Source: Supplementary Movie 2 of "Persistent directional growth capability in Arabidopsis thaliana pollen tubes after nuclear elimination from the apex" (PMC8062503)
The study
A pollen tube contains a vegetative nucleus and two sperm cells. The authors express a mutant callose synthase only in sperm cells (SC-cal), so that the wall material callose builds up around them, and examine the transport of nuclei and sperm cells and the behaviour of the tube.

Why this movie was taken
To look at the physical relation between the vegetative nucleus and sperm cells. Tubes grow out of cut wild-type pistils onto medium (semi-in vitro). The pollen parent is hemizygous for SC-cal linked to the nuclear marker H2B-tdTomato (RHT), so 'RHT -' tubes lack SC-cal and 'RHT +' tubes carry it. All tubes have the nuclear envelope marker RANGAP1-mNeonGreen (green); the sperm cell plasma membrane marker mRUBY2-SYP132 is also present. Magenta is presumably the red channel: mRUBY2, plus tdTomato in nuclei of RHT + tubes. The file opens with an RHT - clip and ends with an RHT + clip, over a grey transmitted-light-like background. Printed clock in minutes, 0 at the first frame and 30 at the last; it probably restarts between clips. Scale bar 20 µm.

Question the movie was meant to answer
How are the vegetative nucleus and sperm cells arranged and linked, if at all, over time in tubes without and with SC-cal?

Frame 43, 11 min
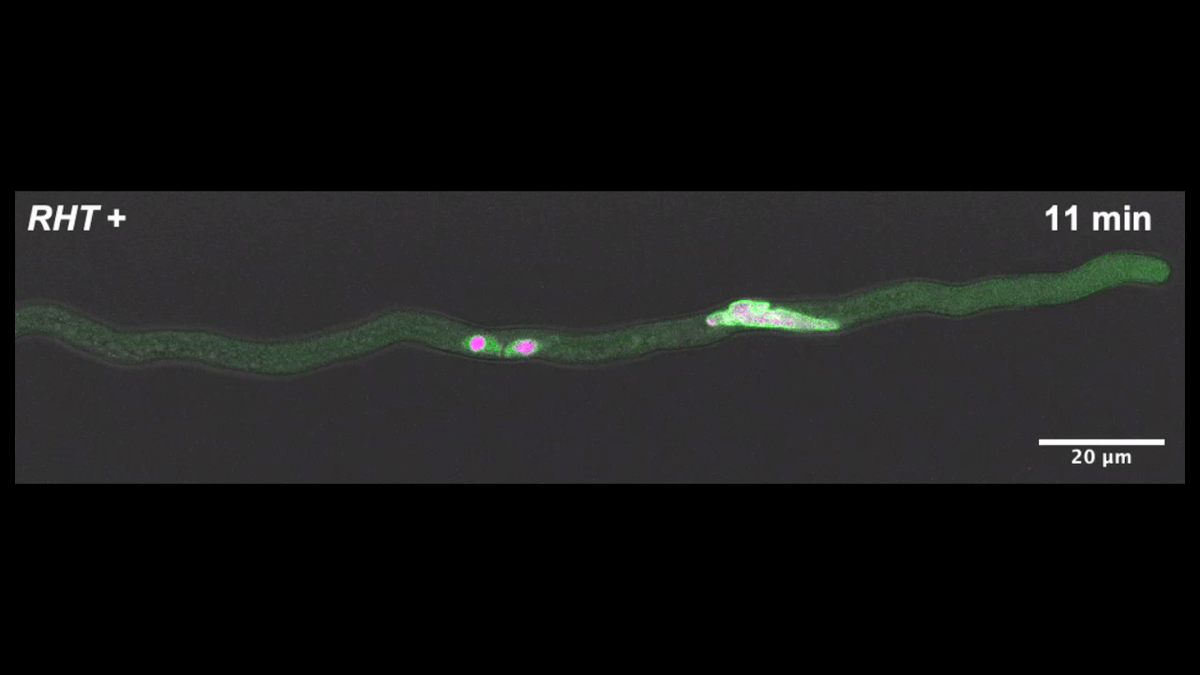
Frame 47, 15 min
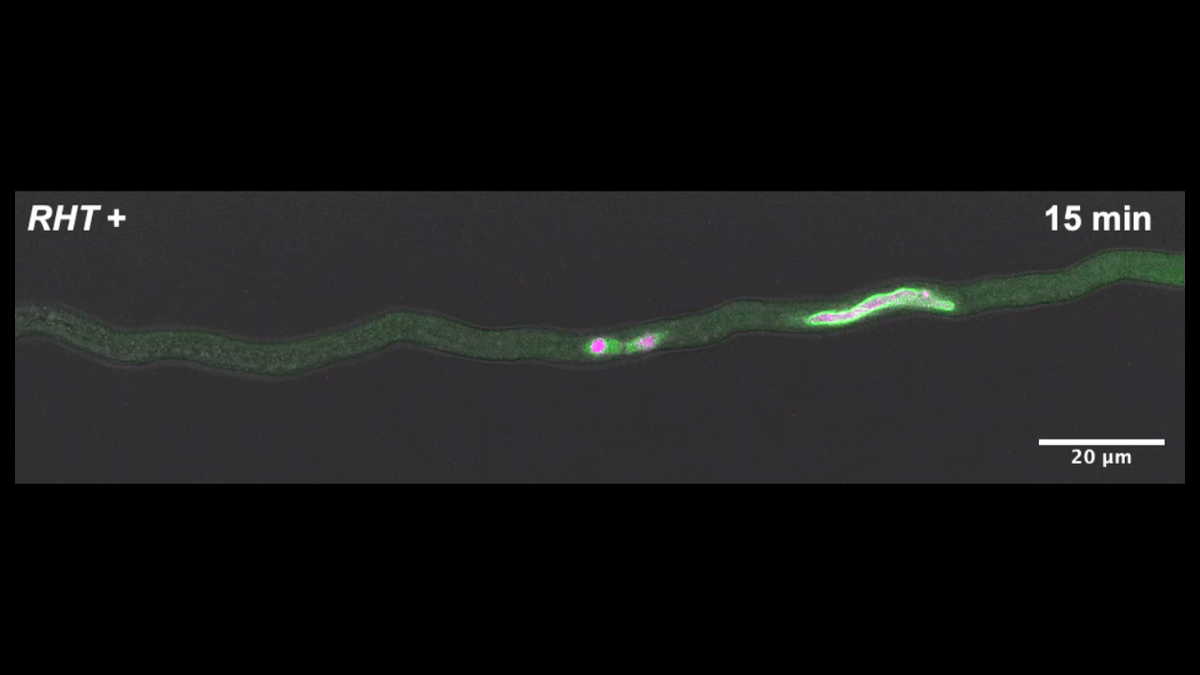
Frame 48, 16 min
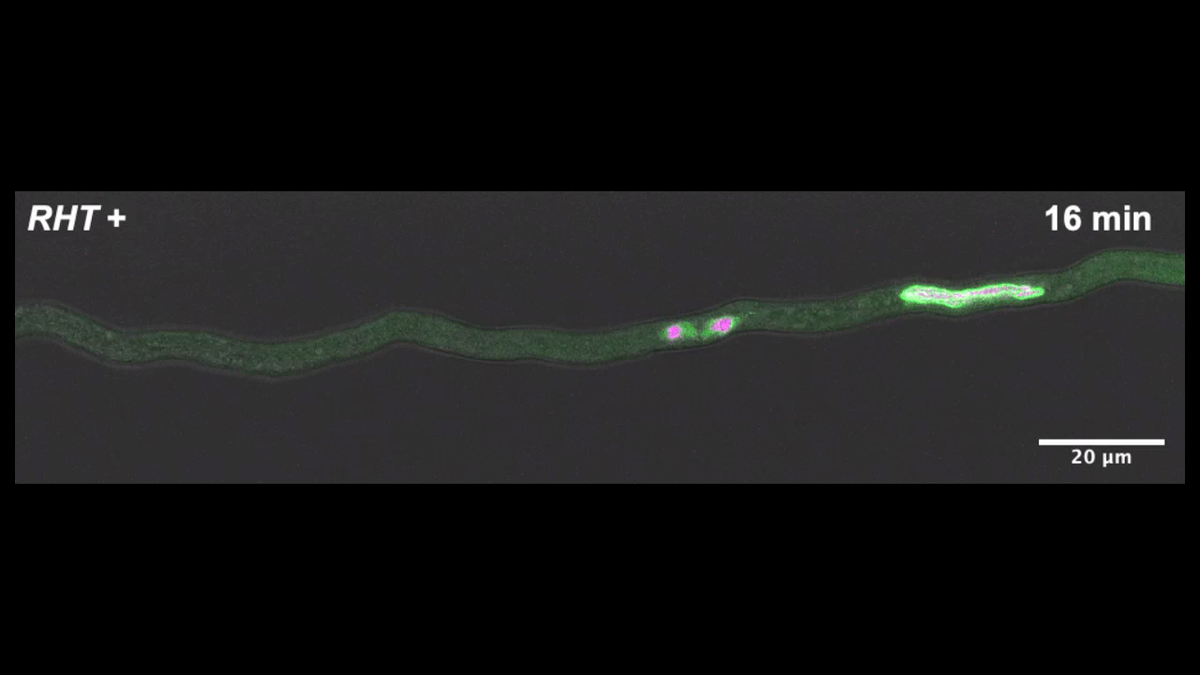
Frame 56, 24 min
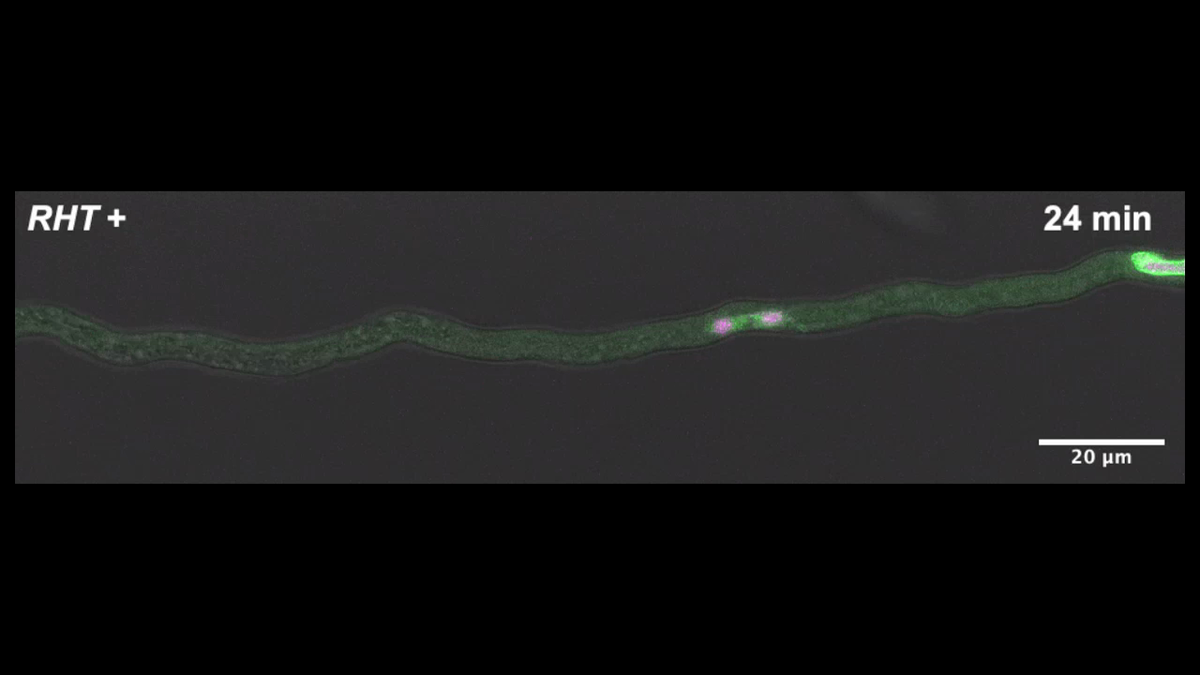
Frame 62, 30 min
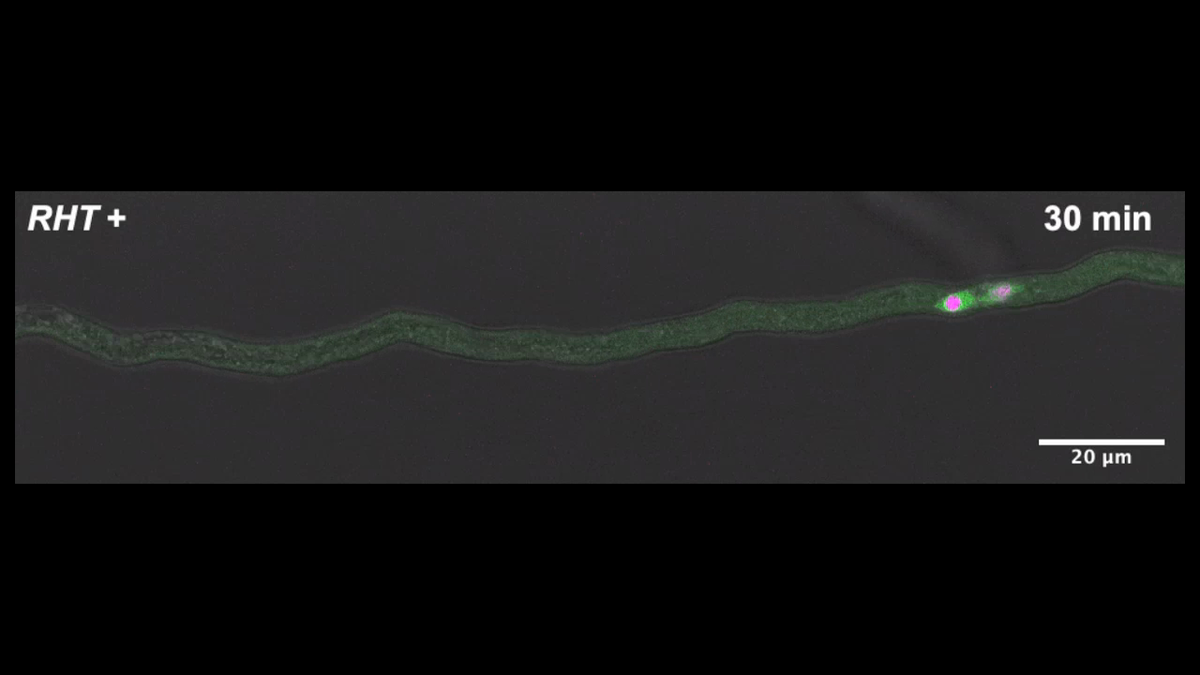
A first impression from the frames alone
The leading callose-expressing sperm cell keeps a short forward process that ends freely in the cytoplasm. Seen: the leading sperm cell has a faint RANGAP1 taper at several times, including 16-21 min, and at 24 min a fine curved wisp reaches a few µm ahead along one side of the tube. The nucleus is then about 55 µm away. Inference: this could be a retracted or stunted remnant of the projection that spans the gap in the control, so the cell may still polarise toward the nucleus but fail to hold it. A drag-shaped cell end, or a strand thinning below detection, could look the same. Neither SYP132 nor callose can be separated here.

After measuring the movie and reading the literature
Callose-coated sperm cell may keep forward stub
In the one filmed pollen tube whose sperm cells are coated with callose, a tiny green spot sits just ahead of the front sperm cell and moves with it in about a third of the frames, and it may be what is left of the thread that normally links that cell to the vegetative nucleus.

What cannot be settled here comes first: this movie has no separate sperm-membrane colour, no callose stain and one focal plane, and only one SC-cal tube carries the marker. The other three movies lack one. Whether the feature is sperm cytoplasm, and how it arose, is untested.

Normally a thin projection ties one sperm cell to the vegetative nucleus. The first reader proposed that the leading callose-coated sperm cell keeps a short, freely ending forward process.

A steady taper is not confirmed. The cell body fades by about 4 µm ahead of its nucleus, and its front edge is only slightly softer than the rear edge of the pair (18 of 31 frames). What is there is a small green spot or streak 4.4-6 µm ahead. It is clear in 8 of 31 frames on both colour tests (9 with frame 45), and in 6 of the 17 frames named; 8 of those 17 show no spot. Peaks cluster at this distance: 20 at 4-6 µm, 14 over the next 14 µm, and 1 behind the pair. It is seen at four places along the tube and goes when the cell leaves. In the one scorable backward step it moves back with the cell and stays in front. It is greener than granules: 9/17 against 1/25. The cell's glow could have caused that, so I matched the background by distance from the cell: 12/24 front, 3/68 far, 0/3 rear.

No strand is detected beyond the spot in 31 of 31 frames, while the same measure finds the control link in 24 of 25 measurable frames; frame 4 shows that it can miss part of a link.

The best explanation is a remnant of the lost projection, about 55%. A callose-lined tail reaches the vegetative nucleus in Fig. 2a, and sperm callose becomes common only in mature pollen. Both come from other cells, and they suggest that the link can form and later be lost. A vegetative vesicle stuck to the front remains the main rival. Continued polarisation toward the nucleus is not supported.

The paper reports the loss of connection and longer separation, not a stub. PMC9909283 already calls the tail fragile after such disruption, so a broken tail is expected. What is left as new is a possible remnant in one cell. The test is to follow SC-cal tubes from germination with a sperm membrane marker in its own colour and optical sections.

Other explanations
1. Vegetative vesicle or granule at, or stuck to, the cell front (20%). For: mottled cytoplasm; 8 of 17 near spots no greener than granules, 12 of 24 in the halo-matched test. Against: fixed distance and green excess in the rest. A stuck green vegetative vesicle is not excluded.
2. Continuous thread below detection or out of plane (10%). For: the control itself drops to 0.61 in frame 4. Against: absent in 31/31 frames; gap ranges from under 13 to about 60 µm.
3. Inner vegetative membrane fragment or callose lump (7%). The membrane pattern is altered in SC-cal pollen (Fig. 2e-g) and callose is lumpy along the tail (Fig. 2a); but neither is expected to carry RANGAP1.
4. Drag-shaped cell end (5%). For: weak edge asymmetry. Against: spot stays ahead in 1 of 1 scorable backward step and through pauses.
5. Projection that never formed fully (3%). Fig. 2a and Supplementary Fig. 1g argue against, in other cells.
Halo of the bright cell as the source of the green excess: tested and not sufficient.

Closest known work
Nearest: PMC9909283 (opened by keyword, same laboratory): describes the tail-like protrusion and says it 'becomes fragile' when sperm and nuclear motility are uncoordinated, citing the source paper. Same idea of breakage; left as new is only a possible remnant on the sperm cell, in one tube.
PMC8062503 (source, opened): loss of connection in this movie; no remnant described.
PMC7921805 (opened by keyword): occasional germ-unit dissociation with sperm still moving both ways; not the projection's end.
PMC11286290 (introduction and keywords): gum mutants keep the link despite separation.
PMC11828830 (opened by keyword): normal projection. PMC11211427 (opened by keyword): microtubules in germ-unit transport. PMC9729840 (opened by keyword): SC-cal review.
Ge et al. 2011 on germ-unit dissociation is only cited in these; I could not open it, and it may show detached tails.

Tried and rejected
Threshold length of the front taper: no elongation (3.1-4.2 µm). Edge asymmetry: weak, 18/31. SYP132 in red: swamped by tdTomato and the grey underlay. Tail on the rear of the vegetative nucleus in the SC-cal tube: sometimes pointed, no thread seen. First colour test returned nothing, redone, with matched contrast and with matched halo. My earlier statements that the stub 'persists' and the figure of 65% were too strong and are withdrawn.

